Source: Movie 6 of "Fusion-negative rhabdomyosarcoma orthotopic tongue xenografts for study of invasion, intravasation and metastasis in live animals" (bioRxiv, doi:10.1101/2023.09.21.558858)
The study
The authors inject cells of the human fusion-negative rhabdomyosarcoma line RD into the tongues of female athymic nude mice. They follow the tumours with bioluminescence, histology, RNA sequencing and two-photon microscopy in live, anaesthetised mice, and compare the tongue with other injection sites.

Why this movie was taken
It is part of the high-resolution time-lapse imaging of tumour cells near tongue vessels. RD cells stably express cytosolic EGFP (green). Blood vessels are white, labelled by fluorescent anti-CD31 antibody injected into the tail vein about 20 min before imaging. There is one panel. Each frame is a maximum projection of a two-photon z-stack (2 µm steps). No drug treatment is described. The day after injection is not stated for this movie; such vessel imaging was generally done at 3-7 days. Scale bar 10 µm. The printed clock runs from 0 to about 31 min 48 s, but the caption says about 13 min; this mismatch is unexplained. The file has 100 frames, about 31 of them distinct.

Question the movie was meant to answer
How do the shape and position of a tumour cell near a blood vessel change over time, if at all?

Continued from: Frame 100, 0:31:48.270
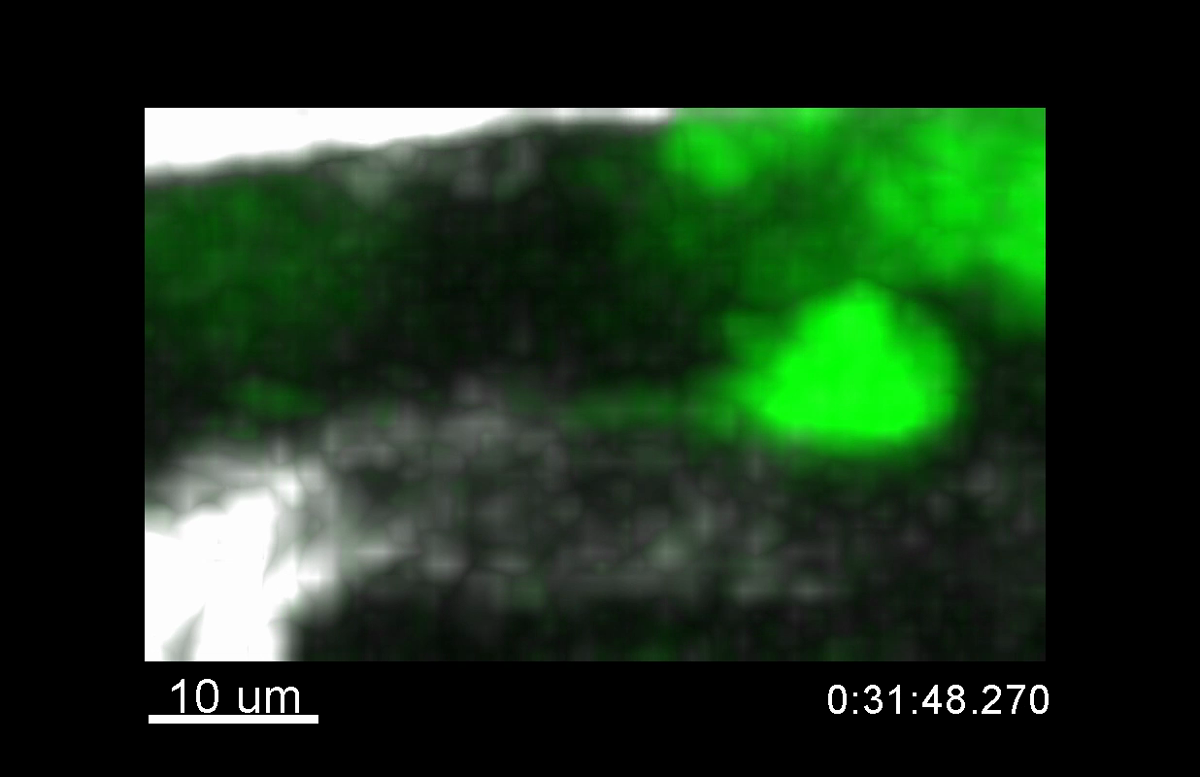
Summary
A human rhabdomyosarcoma cell in the mouse tongue keeps its place beside a small CD31-labelled vessel while it reshapes one side and sends a long, thin process along the vessel. At 0:00 its EGFP-filled body has one process about 7 µm long. The process shortens to a stub by 8:40, refills as a lobe near 12:51, when an isolated EGFP patch first appears farther along the same line, narrows to a finger by 14:08 and fades at 17:01. From 19:16 a thin line follows the vessel margin; at 22:29 and 23:27 it joins the body to the patch without a break. Its outer end advances from about 18 µm from the body at 21:12 to 25 µm at 25:42 and 30 µm by 28:54, then holds to 31:48. The shoulder facing away from the vessel sharpens and blunts repeatedly.

Actin assembly, contraction and cytoplasm flow could drive these changes, but none is labelled. After 12:51 the process usually dims when the body is displaced toward the vessel and returns when it moves back, so many apparent retractions are probably depth or tissue shifts. The body moves about 5 µm across the field, but the adjacent vessel shifts almost as far, so this is mostly tissue drift. Neither cell migration nor vessel entry is seen.

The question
The movie answers the question partly. The cell's shape changes: 0:00 and 8:40 show a process shortening to a stub, and 21:12 to 28:54 show a vessel-aligned process lengthening by about 11 µm, at about 1.5 µm per minute of printed time, or nearer 3.5 by the caption's duration. Its position relative to the vessel hardly changes: between 0:00 and 31:48 body and vessel move together, leaving a relative approach of only about 1 µm, close to the uncertainty, and the body's far edge ends about 1 µm away from the direction of the process. The authors' caption calls the structure an invadopodia-like protrusion extending along the vessel wall. Its extension fits the frames; its identity is untested, because invadopodia are actin-rich and degrade matrix (PMC6756237) and neither property is reported here. Contact and entry cannot be judged from a projection, and the clock mismatch makes all rates uncertain.

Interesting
1. The process grows along the vessel as a beaded line (23:27, 25:42, 28:54), perhaps as a sensor, track-following protrusion or anchor. Confidence is good that the nearer half belongs to this cell, moderate for the full 30 µm, because only a faint trace at 30:50 bridges the far gap. Tip growth is likelier than one travelling bead, since the tip leads the swelling, but filling of a pre-formed process remains possible. A membrane marker and unprojected stacks would test continuity; LifeAct would show growth, and Tks5 with a matrix-degradation reporter would test for invadopodia.

2. Protrusion recurs at one vessel-aligned pole, while the shoulder facing away forms only short spikes. The vessel's basement membrane might stabilise polarity. Confidence is low to moderate with one cell. Many cells could be scored for protrusion angle and lifetime near and far from vessels, with laminin labelled and integrins blocked.

3. CD31 label drops sharply between the bright segment and the adjoining vessel throughout, and the study's other CD31 movie also shows strong and weak, patchy vessels side by side. This could reflect poor perfusion, vessel type or lower endothelial CD31. The difference is clear, its cause is not. Injected dextran would show flow, and CD31 staining of fixed sections would show total protein.

